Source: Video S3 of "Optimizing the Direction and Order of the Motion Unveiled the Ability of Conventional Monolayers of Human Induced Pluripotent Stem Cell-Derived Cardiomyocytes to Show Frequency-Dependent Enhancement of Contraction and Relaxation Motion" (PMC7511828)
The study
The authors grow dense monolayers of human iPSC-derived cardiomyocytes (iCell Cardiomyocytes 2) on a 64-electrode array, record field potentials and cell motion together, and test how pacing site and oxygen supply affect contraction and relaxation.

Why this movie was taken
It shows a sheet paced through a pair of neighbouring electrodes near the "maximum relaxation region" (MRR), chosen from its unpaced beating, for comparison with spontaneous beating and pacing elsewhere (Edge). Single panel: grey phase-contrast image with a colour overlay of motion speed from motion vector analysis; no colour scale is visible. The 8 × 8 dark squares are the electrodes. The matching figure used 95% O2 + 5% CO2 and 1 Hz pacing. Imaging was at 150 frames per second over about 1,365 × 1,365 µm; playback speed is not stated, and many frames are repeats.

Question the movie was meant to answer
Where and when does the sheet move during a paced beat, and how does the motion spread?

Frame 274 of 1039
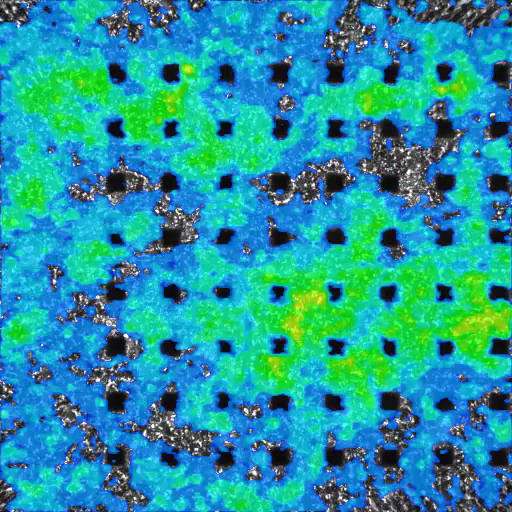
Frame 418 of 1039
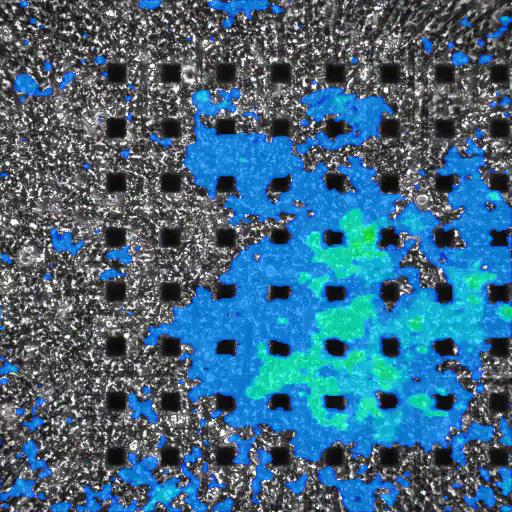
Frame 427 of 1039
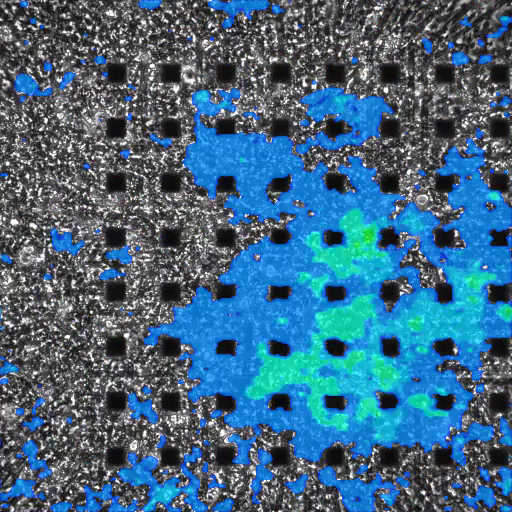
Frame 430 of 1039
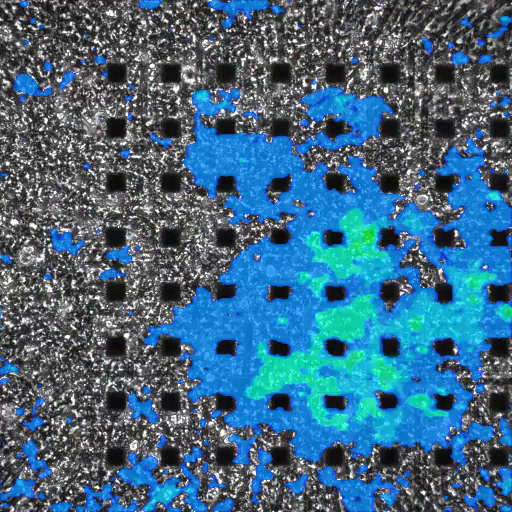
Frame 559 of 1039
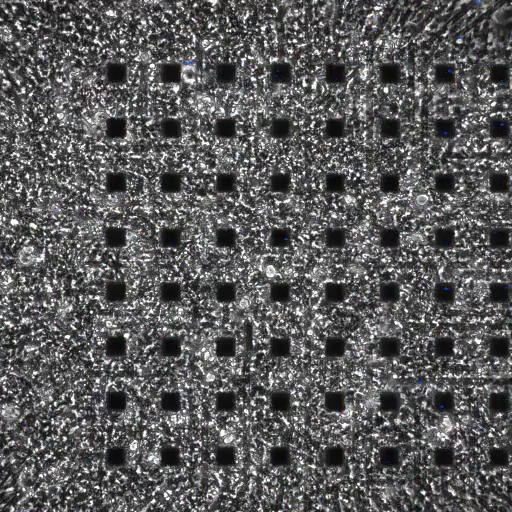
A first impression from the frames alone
The relaxing sheet swings past rest, which passive recoil with inertia is unlikely to explain. Frames and earlier tracking: the central cells pass their resting positions near frames 311-327, go about 1.3 µm beyond rest, and move fast again at frames 384-413 while returning. The field is about 0.15-0.2% larger than at rest around frames 359-375. Established knowledge: at this scale, thin layers attached to a substrate are dominated by viscous and elastic forces, and inertia is negligible, so they should not ring like a mass on a spring. This weakens the notes' idea of elastic recoil carrying the centre across. Inference: an active, unequal pull is more likely, either from slowly relaxing cells within rows six and seven or from tissue outside the field that is still shortened and stretches the field from its margins. Small fast patches at the field margins at frames 325-354 would fit an outside pull, but the tracker is least reliable there. A passive sheet with several viscoelastic time constants could also cross zero once.

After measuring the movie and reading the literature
Relaxing heart-cell sheet overshoots, then springs back
In all 14 beats measured from one sheet, many relaxing human heart cells moved past their resting places and then returned, and most of the motion in the last relaxation peak was that return; uneven pulling between neighbouring areas is the likely but untested cause.

The decisive tests could not be run: no movie blocks contraction, maps force or calcium, or shows the sheet edge. What follows separates motion, which is measured, from cause, which is inferred.

Heart-cell sheets are usually described as shortening and then returning to rest. This one goes further. In the heat-map movie the centre crosses rest between frames 287 and 303, lies 1.1 µm beyond it at 335-361 and is back by about 431. The raw movies of the same sheet agree: in 14 of 14 beats the mean site goes past rest and the whole field becomes larger than at rest. Synthetic shifts are recovered, a second tracker agrees and the electrodes stay still. The effect is smallest under the central pacing shown here, where about half the sites pass rest by 0.3 µm, against roughly 90% with edge pacing and 80% in spontaneous beats. All of this is one culture.

What pulls the sheet past rest? Inertia is negligible at this scale (established knowledge). At overshoot, stretched and shortened areas coexist. A patch between electrode rows six and seven, near rest length at the contraction peak, is shortened by about half a percent in every beat. That supports the first reader's suggestion of a pull from those rows. Outward motion of all four margins also fits a pull from outside. I favour uneven relaxation at 65-70%. Several results count against certainty. The patch could be passively squeezed. With edge pacing the overshoot nearly mirrors the contraction pattern, r -0.80, as a passive sheet might. The overshoot peaks near the second field-potential peak, but Fig. 9 shows that the end of relaxation drifts from it with pacing rate in this gas, and Fig. 5 marks no duration difference between sites at 1 Hz.

The useful consequence concerns the last relaxation peak. In all 14 beats most of its motion is in the contraction direction, and more than half is return from beyond rest: 57-84% with central pacing, 91-97% with edge pacing, 83-90% in spontaneous beats. The paper links this phase to calcium removal by the sodium-calcium exchanger. The motion does not disprove that, since calcium removal could still set the timing.

Much is already in view. Figs 1 and 7 plot the reversed sign and the Discussion suggests passive stretch. PMC9299844 reports multiphasic motion on rigid surfaces and models stronger cells stretching weaker ones. Left as new are the measured passage beyond rest, the net enlargement, and the late peak as a return: a new case of a known kind. Blocking myosin during an imposed stretch, or whole-sheet force maps, would decide the cause.

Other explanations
1. Passive relaxation with spatially varying viscoelastic times: about 25%. For: an overdamped sheet can cross zero once; in Edge and spontaneous beats the overshoot is nearly the reverse of the contraction pattern (r -0.80, -0.66); no contraction-blocked control. Against: in MRR that correlation is only -0.40; shortening appears late in patches that were at rest length at the peak, though compression could do this too.

2. Shortened patches are squeezed passively, with all the active pull outside the field. Not separable from the best explanation by motion alone.

3. Inertial ringing: <2%. Inertia is negligible at this scale (established knowledge, not tested); one excursion of about 0.2 s.

4. Tracker, overlay, drift or focus artefact: <3%. Raw movies, two trackers, still electrodes, 14 repeats.

5. Electrical delay from the pacing site: at the paper's 0.19-0.23 m/s crossing the field takes about 7 ms (inference), too short alone. Pacing site does change the overshoot's size.

6. Choice of reference direction: part of the MRR figure depends on it (0.26-0.65 µm), because contraction there rotates during the beat. The field enlargement does not depend on it.

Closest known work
PMC9299844 (opened), nearest: hiPSC-cardiomyocyte monolayers on glass or plastic show multiphasic motion despite uniform action potentials, lost on soft gel or after detachment; a cell-cluster model has stronger cells stretching weaker ones. Same: rigid surface, multiphasic motion, coupled uneven force. Left as new: measured passage beyond rest over a millimetre field, net field enlargement, and the late speed peak being mostly return. Only the passages returned were read, so its figures may show more.

PMC7511828 (source, opened): sign reversal plotted and passive stretch suggested; overshoot not stated.

PMC8393947 (abstract only): post-systolic shortening in the heart, a related whole-organ idea.

PMC10911597 and PMC9510985 (abstracts only): lengthening speeds relaxation; related mechanism only.

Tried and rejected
- My earlier claim that shortened patches lie mostly near the margins: withdrawn for MRR (64-67%, chance 65%) and kept for Edge and spontaneous beats.
- My earlier rejection of the reader's rows-six-and-seven source: withdrawn; the largest shortened patch in MRR and spontaneous beats is there, and it recurs in Edge. But the same rows also contain stretched sites (40-47% in MRR).
- "100%" return at the Edge slow peak (smoothed average): replaced by per-beat 91-97%.
- Strict lock to the field potential: weakened by Figs 5 and 9.
- Heat-map timing alone: too coarse.
- A single uniform passive pattern: disfavoured in MRR, not cleanly in Edge.
- The stated 0.2x playback speed was not used; timing assumes 1 Hz = 120 file frames in S5 and S6, and the same rate for S1.

